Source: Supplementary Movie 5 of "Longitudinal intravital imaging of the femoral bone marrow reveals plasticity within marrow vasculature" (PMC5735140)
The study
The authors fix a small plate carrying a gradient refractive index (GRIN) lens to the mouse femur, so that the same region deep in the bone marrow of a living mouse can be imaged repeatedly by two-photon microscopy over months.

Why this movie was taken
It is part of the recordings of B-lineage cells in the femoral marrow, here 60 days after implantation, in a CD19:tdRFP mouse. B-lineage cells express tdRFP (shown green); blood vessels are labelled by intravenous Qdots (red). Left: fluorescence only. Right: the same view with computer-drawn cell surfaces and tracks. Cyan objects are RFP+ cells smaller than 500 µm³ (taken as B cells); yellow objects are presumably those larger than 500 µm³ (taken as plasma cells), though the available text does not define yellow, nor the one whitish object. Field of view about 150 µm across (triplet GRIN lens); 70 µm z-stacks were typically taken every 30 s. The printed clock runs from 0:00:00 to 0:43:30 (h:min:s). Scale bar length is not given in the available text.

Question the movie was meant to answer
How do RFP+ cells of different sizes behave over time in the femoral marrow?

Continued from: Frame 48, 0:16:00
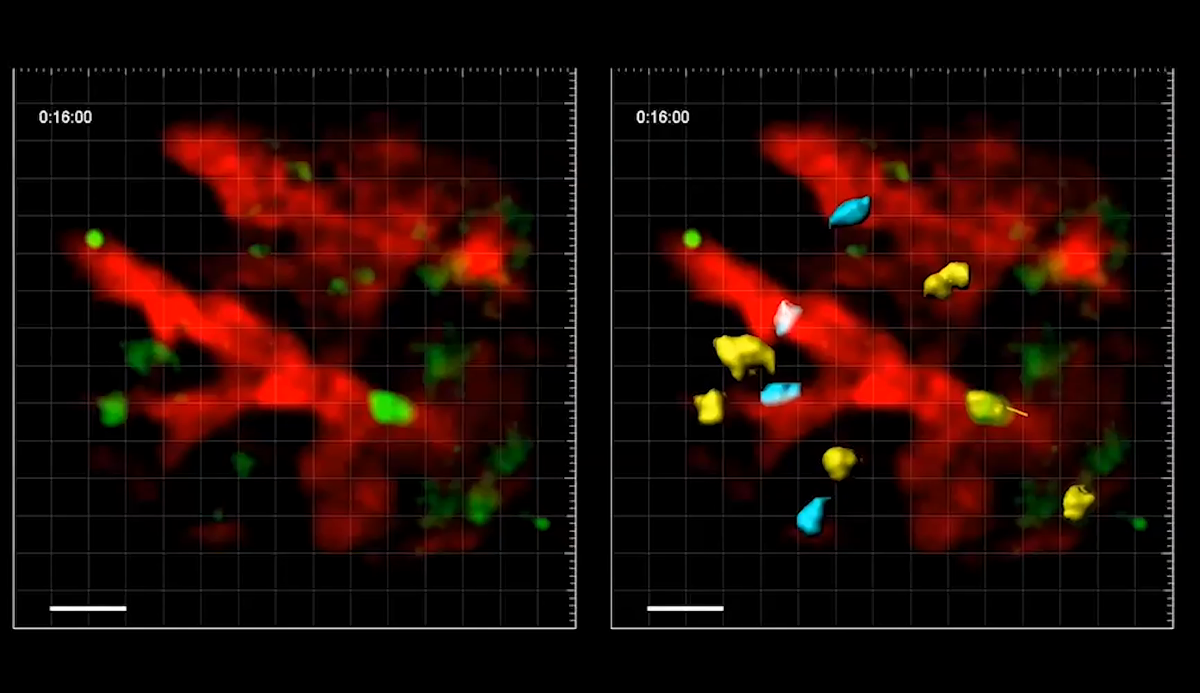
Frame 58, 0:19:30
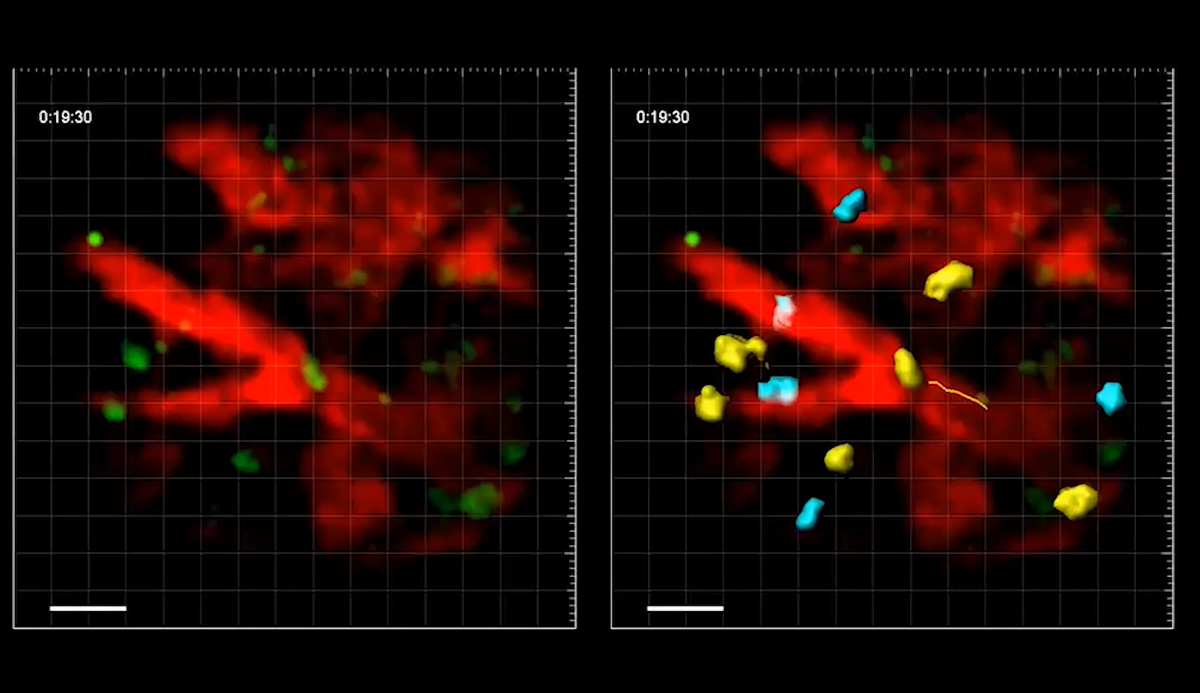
The large-class RFP+ cell does not stop where it met the right-hand vessel arm; it now crawls along the arm to the branch point. It covers about 24 µm in 3.5 minutes, near 7 µm/min, with no reversal seen, and its tdRFP moves with the drawn body. The other tracked cells and the vessels hold place, so this is active migration. The speed fits amoeboid, actin-driven crawling, and is probably far too slow for a cell loose in flowing blood. Qdot signal often dips beneath the cell, as if it displaces plasma, so it may be crawling inside the lumen; a cell masking the vessel from in front in the rendering is a weaker alternative. Its dimming by 18:30 may mean a change of depth.

At the branch it is elongated across its path, perhaps turning. Its drawn outline has shrunk from about 10 to 8 µm across, close to the small class, so its plasma-cell label is less secure than its motility.

The small cell by the left arm shrinks to a speck at 17:30 and recovers in place. A small-class cell newly drawn at the far right at 17:30 has clear matching tdRFP by 18:00, so it is a real cell, though detection rather than arrival may explain its appearance.

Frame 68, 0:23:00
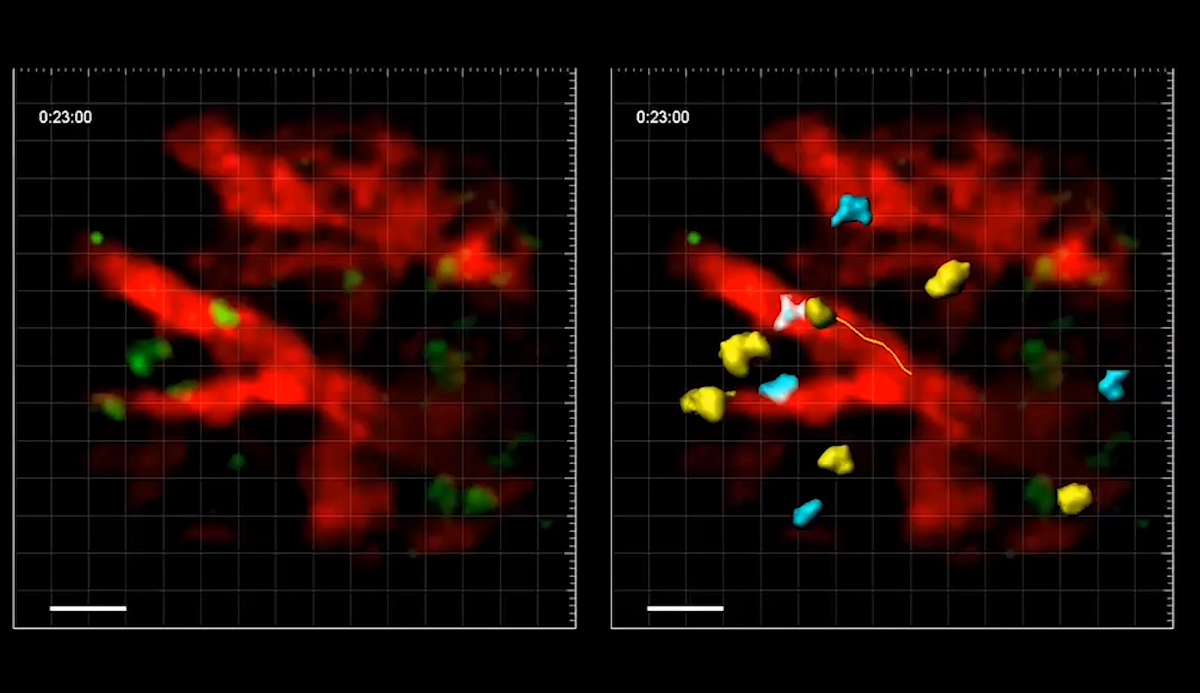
The large-class RFP+ cell turns at the branch point and carries on along the oblique vessel, so the vessel path continues to predict its route. It rounds up and barely advances until 20:00, then resumes at roughly 8–10 µm/min, covering nearly 30 µm by 23:00 without a visible reversal. Such a pause, repolarization and new run fit amoeboid crawling, supporting the turn I suspected at 19:30. tdRFP travels with the drawn body while the vessels and other tracked cells hold place, so this is not tissue drift. Qdot signal beneath the cell falls to a little over half its usual level at 21:30, 22:00 and 23:00, a moving gap in the plasma that favours crawling inside the lumen. Movement on the outer wall, denting or masking the vessel, is not excluded, and flow direction is unknown.

By 23:00 it abuts the whitish, small-class object in projection. That object's new spurs have little matching tdRFP, so contact or a response is only a possibility. The broad tdRFP brightening on the right at 22:00 fades again by 23:00, which argues against recruitment.

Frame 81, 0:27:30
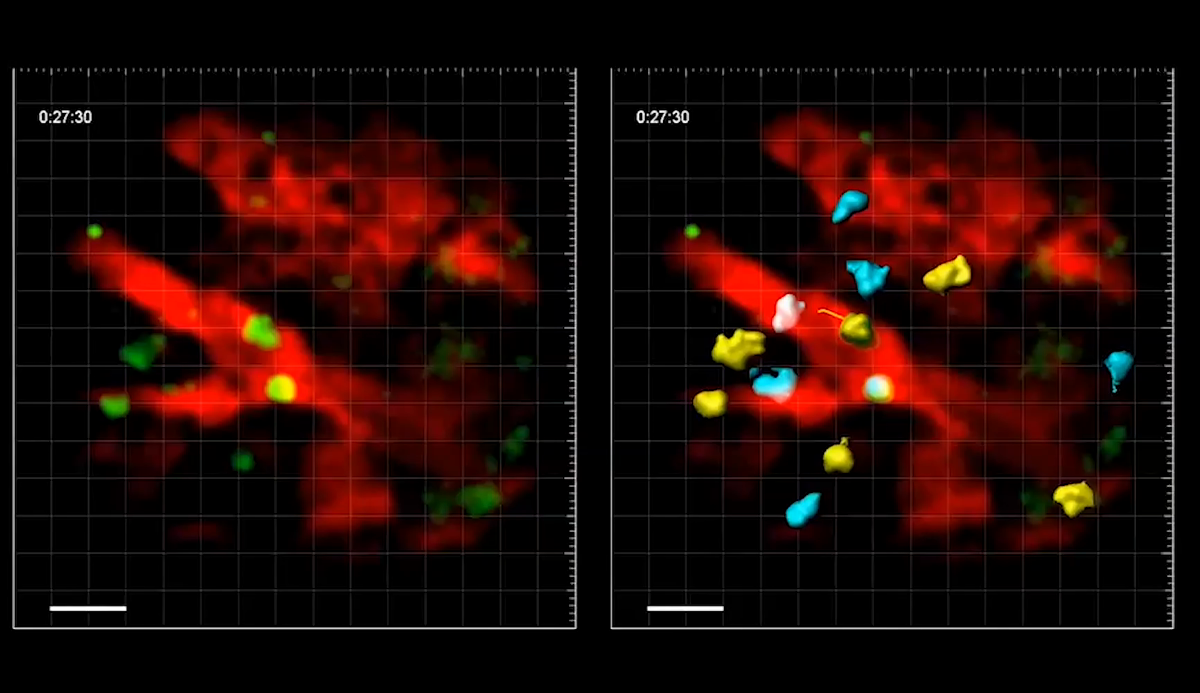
The large-class RFP+ cell ends its run along the oblique vessel and turns back toward the branch point, so the wall seems to guide its path without fixing its direction. It stalls until about 24:00 and is drawn out back along its route at 24:30. By 25:00 its body has shifted about 10 µm that way; it then mostly changes shape, staying local to 27:30. This fits loss of the old front and formation of a new one at the former rear. Travel both ways over one vessel argues against passive carriage by steady flow. Qdot signal beneath it drops to 40–50% at 25:00–26:30, again as if it occupies lumen space. The whitish neighbour fades and recovers in place, so contact as the trigger is only a guess.

At 27:00 a bright, compact, small-class RFP+ cell overlies the branch point, where none was visible at 26:30, and it is still there at 27:30. Its strong tdRFP makes it a convincing cell, perhaps a circulating B cell arresting at the wall, though entry from another depth is possible. The small object newly drawn below the mesh-like bed has little tdRFP, so arrival there is doubtful.

At the far right, the small-class cell edges about 5 µm through tissue toward the isolated vascular patch, with only intermittent tdRFP to support it. Other cells remain local.

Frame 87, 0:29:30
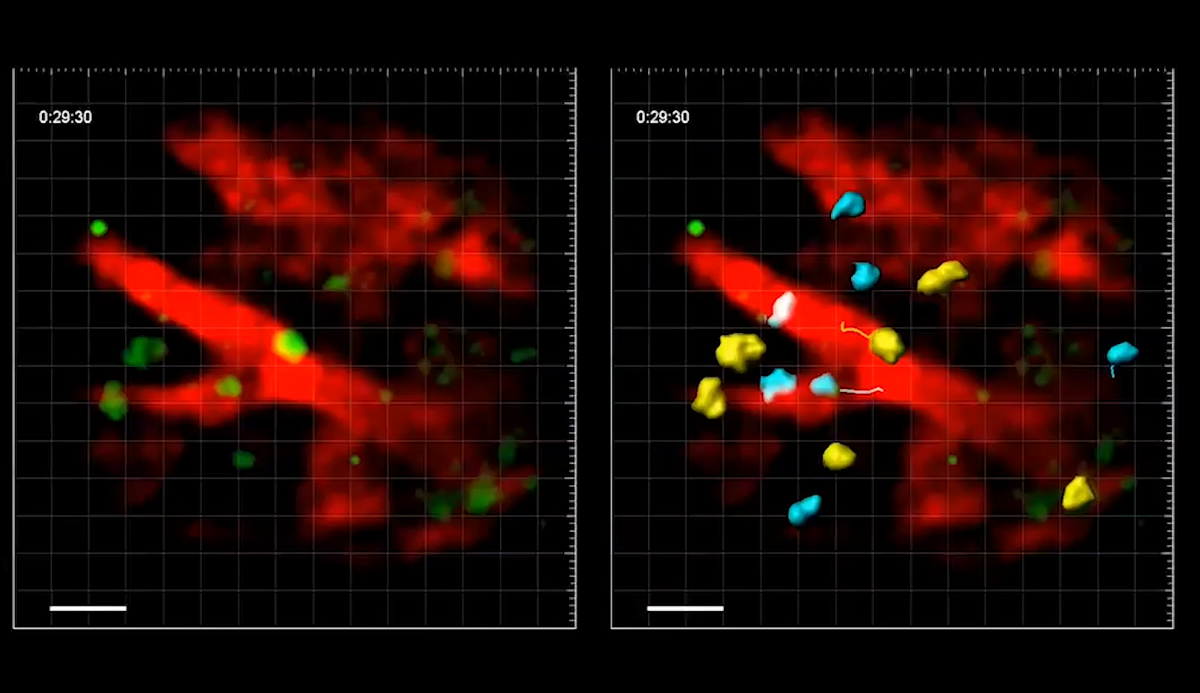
The small-class RFP+ cell at the branch point does not stay arrested; it leaves along the left vessel arm, the first sustained fast travel by a small cell here. It moves only about 5 µm by 28:30, jumps roughly 10 µm in the next 30 s, then nearly stops by 29:30, close to the resident small cell. tdRFP travels with the drawn body, and at 29:00 a round gap in the Qdots sits exactly beneath it, so it is probably inside the lumen. The burst, near 20 µm/min, is fast for steady crawling but possible as a brief lymphocyte sprint; a loosely attached cell slipping or rolling with flow is an alternative, since flow direction remains unknown.

The large-class cell meanwhile stretches toward the branch point by 28:00, then advances about 8 µm in all, mostly in the last 30 s, and ends compact. This confirms its reversal and fits front extension followed by rear contraction. The two cells diverge, so drift cannot explain both. The far-right small cell creeps a further 4 µm or so toward the vascular patch, now with tdRFP beneath it more often, while the others stay local. Sustained travel now spans both size classes.

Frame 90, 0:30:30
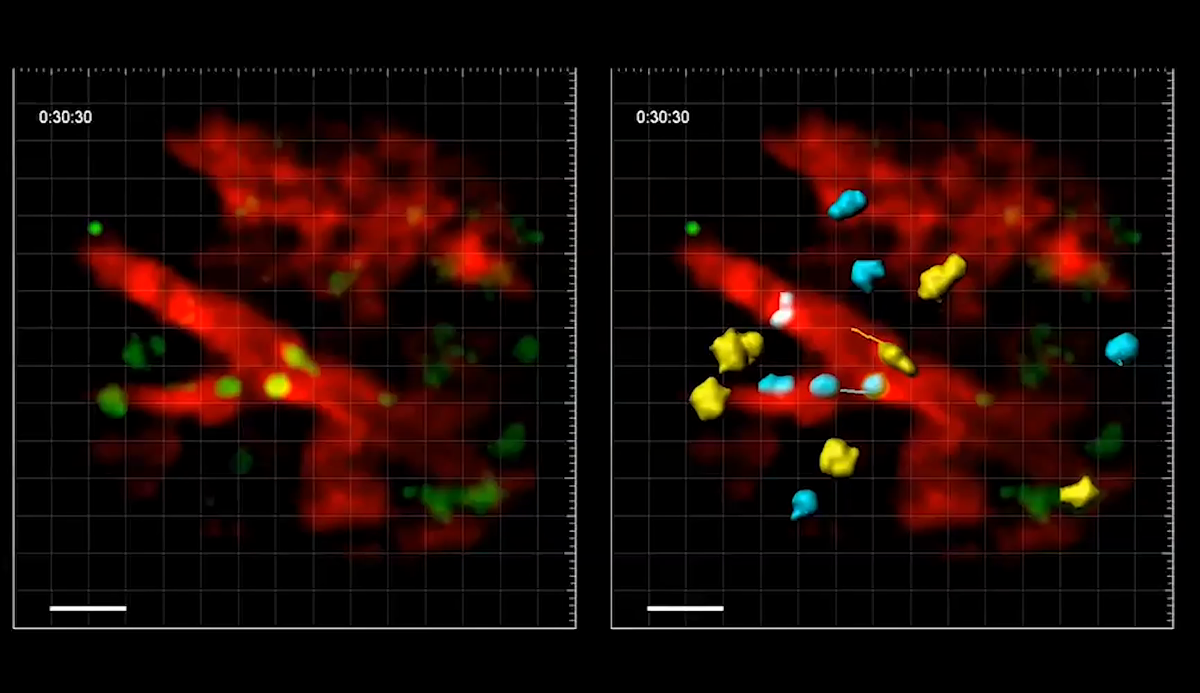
A second small-class RFP+ cell now occupies the branch point, about 13 µm from the first, which has paused on the left arm beside the resident cell. The newcomer is absent at 30:00, then bright, round and fully drawn at 30:30, within a few micrometres of where the first one appeared. The first cell stays whole, so this is not a return or a division. Two sudden appearances at one spot suggest a favoured arrest site for circulating B cells, perhaps where flow slows or the wall is adhesive. RFP+ cells on the right also brighten at 30:30, though, so entry from another depth remains possible.

The large-class cell meanwhile unrounds and stretches through the branch toward the right-hand arm, its centre advancing about 5 µm. Its tdRFP elongates with the drawn body, as expected for front extension, and it is retracing its earlier route. The two pass close in projection, but contact cannot be established. The other tracked cells remain local.

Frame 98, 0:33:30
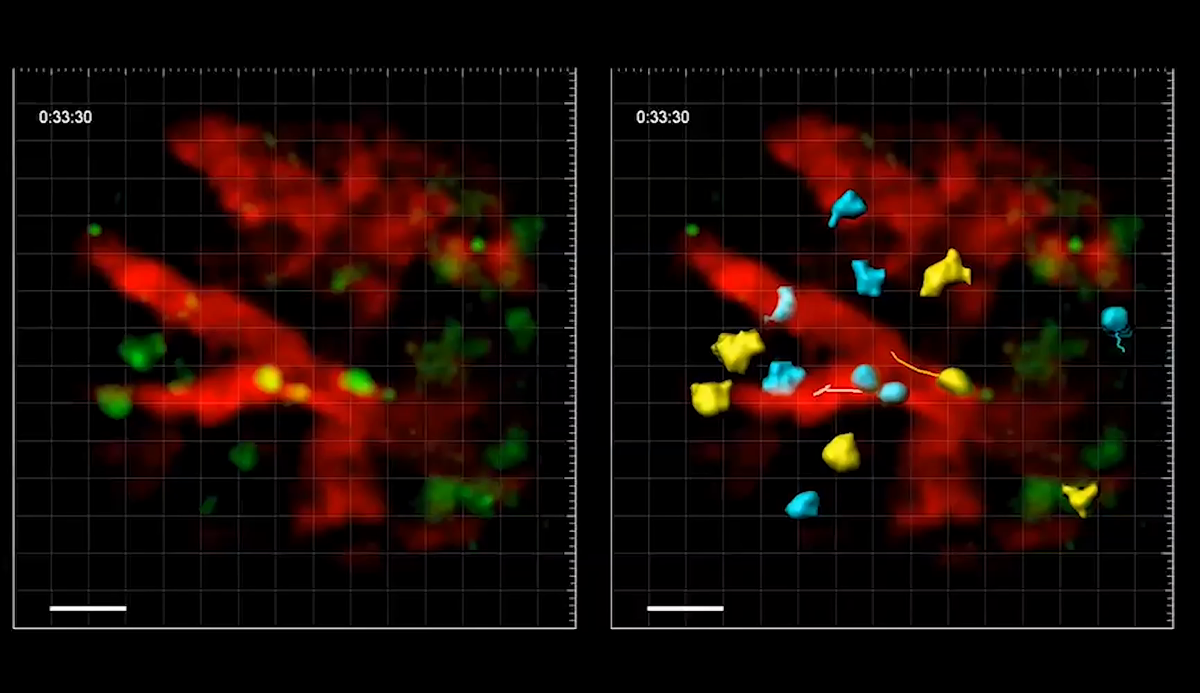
The large-class RFP+ cell completes its reversal through the branch and crawls onto the right-hand arm, retracing its earlier route. It advances about 16 µm in 3 minutes, pausing only near 32:30. Its tdRFP moves with it, which supports steady wall-guided crawling.

The second small cell shifts about 4 µm by 31:30, then holds at the branch, as expected after firm adhesion. The first lingers on the left arm until 32:30, and at 31:00–32:00 a cell-sized gap in the Qdots coincides with it, surrounded by filled lumen, which favours a luminal position. It is undetected at 33:00, and its track appears to rejoin a dimmer small cell just past the stationary one at 33:30. If they are the same cell, it doubled back nearly 20 µm in a minute, possibly as a sprint or flow-assisted slip; replacement by another cell remains possible.

At the far right, the small-class cell travels steadily about 8 µm through tissue with its tdRFP while its neighbours stay. It keeps the heading of its earlier small steps, toward the isolated vascular patch, and has covered about 20 µm since 22:00. Slow interstitial crawling at 2–3 µm/min therefore also occurs among small cells.

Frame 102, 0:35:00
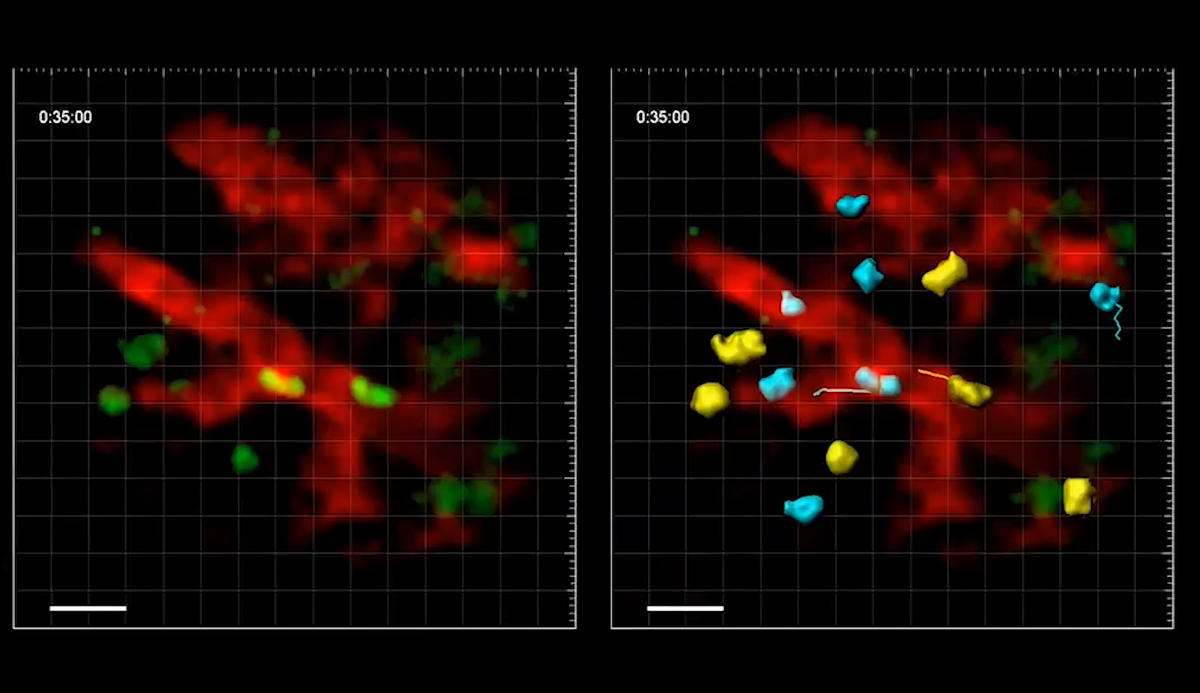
The two small-class RFP+ cells at the vessel branch come together and stay paired. The cell at the head of the left-arm track first moves about 2 µm farther away by 34:00, then comes back. By 34:30 their tdRFP has merged into one elongated signal, and at 35:00 it remains joined. They were separate beforehand, so this is not division. Probably both are held at one adhesive patch of vessel wall, although overlap at different depths would look the same. The moving cell's short reversal followed by settling suggests it has slowed to a firm hold, unlike its earlier burst.

The large-class cell creeps only about 5 µm farther along the right-hand arm, mostly in the last 30 s. It stretches toward a small RFP+ spot just ahead at 34:00, is compact at 34:30, then elongates again. The spot could be its own leading tip or a neighbour.

The small far-right cell crawls roughly 5 µm more through tissue, though its tdRFP is now faint. The other tracked cells stay local.

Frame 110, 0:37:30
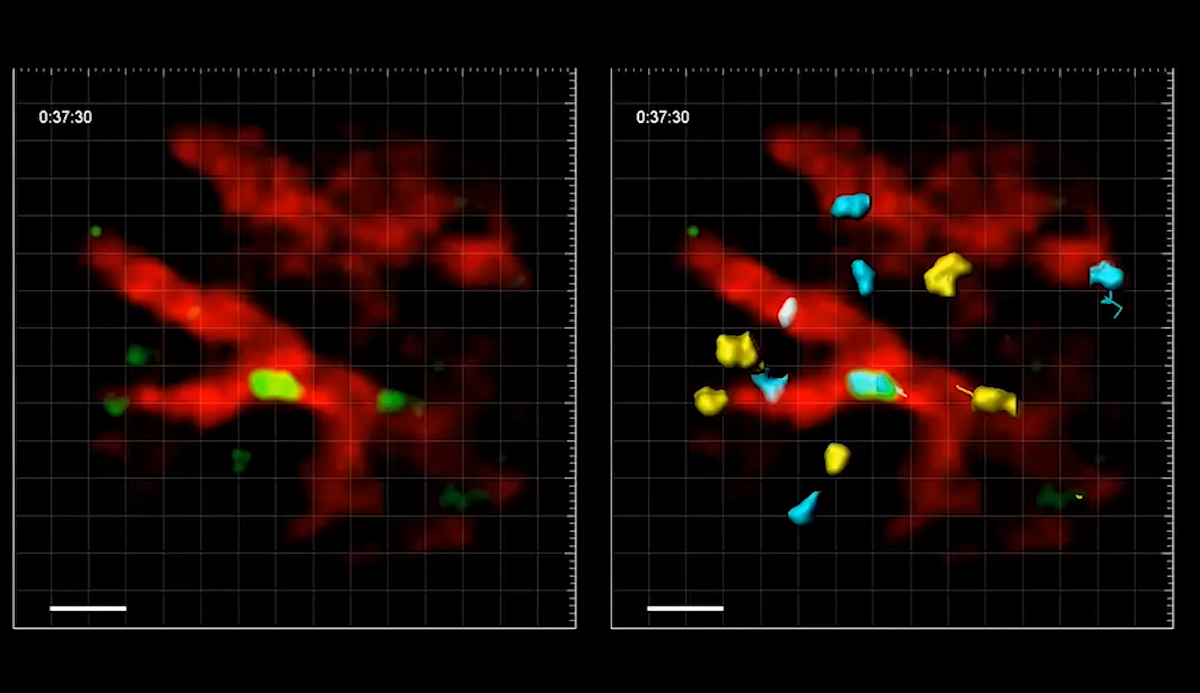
The two small-class RFP+ cells at the vessel branch keep their hold on one site, now as a tighter pair. Their two-lobed tdRFP becomes compact by 36:00 and lengthens again by 37:30, with about 2 µm of net shift. Staying put for minutes supports firm adhesion to a shared patch, perhaps also to each other. The stronger tdRFP is probably overlap or a change in depth; fusion cannot be inferred, as two bodies are still drawn.

The large-class cell creeps about 6–7 µm farther along the right-hand arm. It rounds up and nearly stalls around 36:30–37:00, then stretches forward at 37:30, fitting another pause and protrusion cycle. The far tip has only faint tdRFP and may include a neighbour.

The lower right large cell is reduced to a speck by 36:30 while tdRFP persists there, so it has not clearly left. The small far-right cell's drawn body moves about 6 µm, but weak tdRFP makes its latest step uncertain. The other tracked cells stay local.

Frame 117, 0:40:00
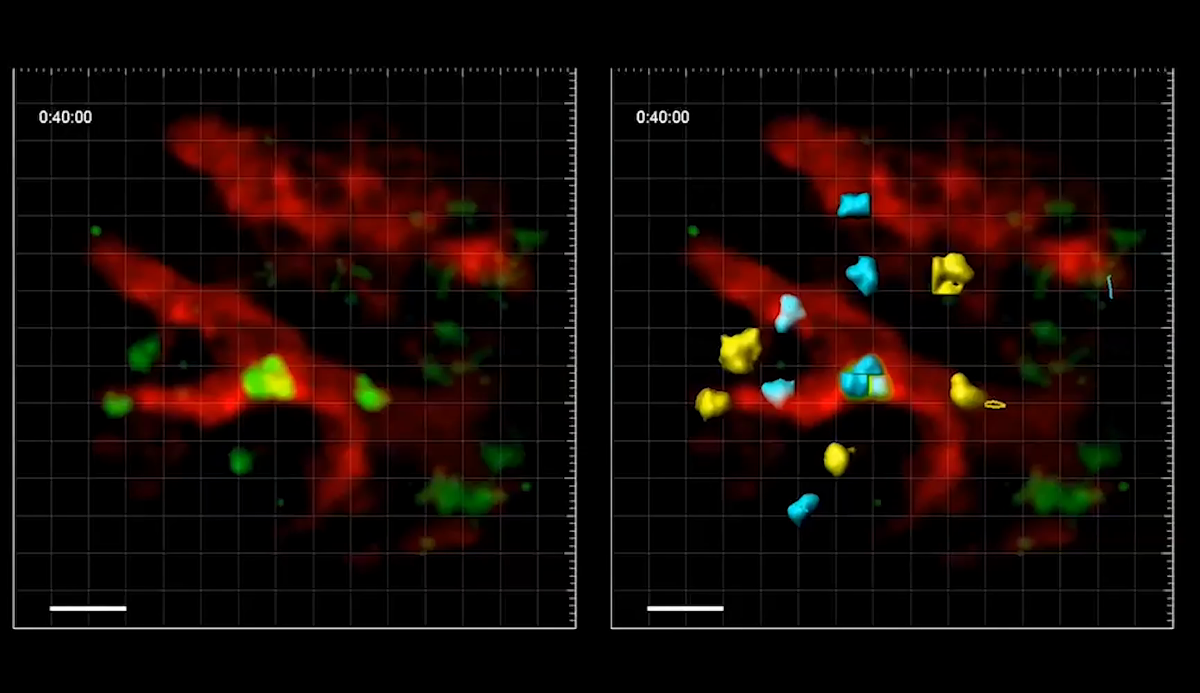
The large-class RFP+ cell reverses again, giving up the right-hand arm and crawling back toward the branch point. It stretches slightly farther outward until 38:30, is compact with a small trailing nub by 39:30, and by 40:00 its tdRFP and drawn body have retreated about 10 µm, folding the track on itself. This fits a new front forming at the former rear. Repeated turns along the same vessel look more like local wall-guided patrolling than a committed exit.

The two small-class cells hold their site at the branch, and a third lobe of bright tdRFP joins them between 39:30 and 40:00. A third body is drawn there, suggesting another cell captured at the same adhesive patch. The straight borders between bodies are drawn by software, however, so an overlapping cell from another depth, or division, remains possible.

RFP+ signals brighten along the right side as Qdots fade in the right-hand arm, pointing to changed sampling depth rather than recruitment. The far-right small cell loses its drawn body, so its exit cannot be inferred. Other tracked cells stay local.

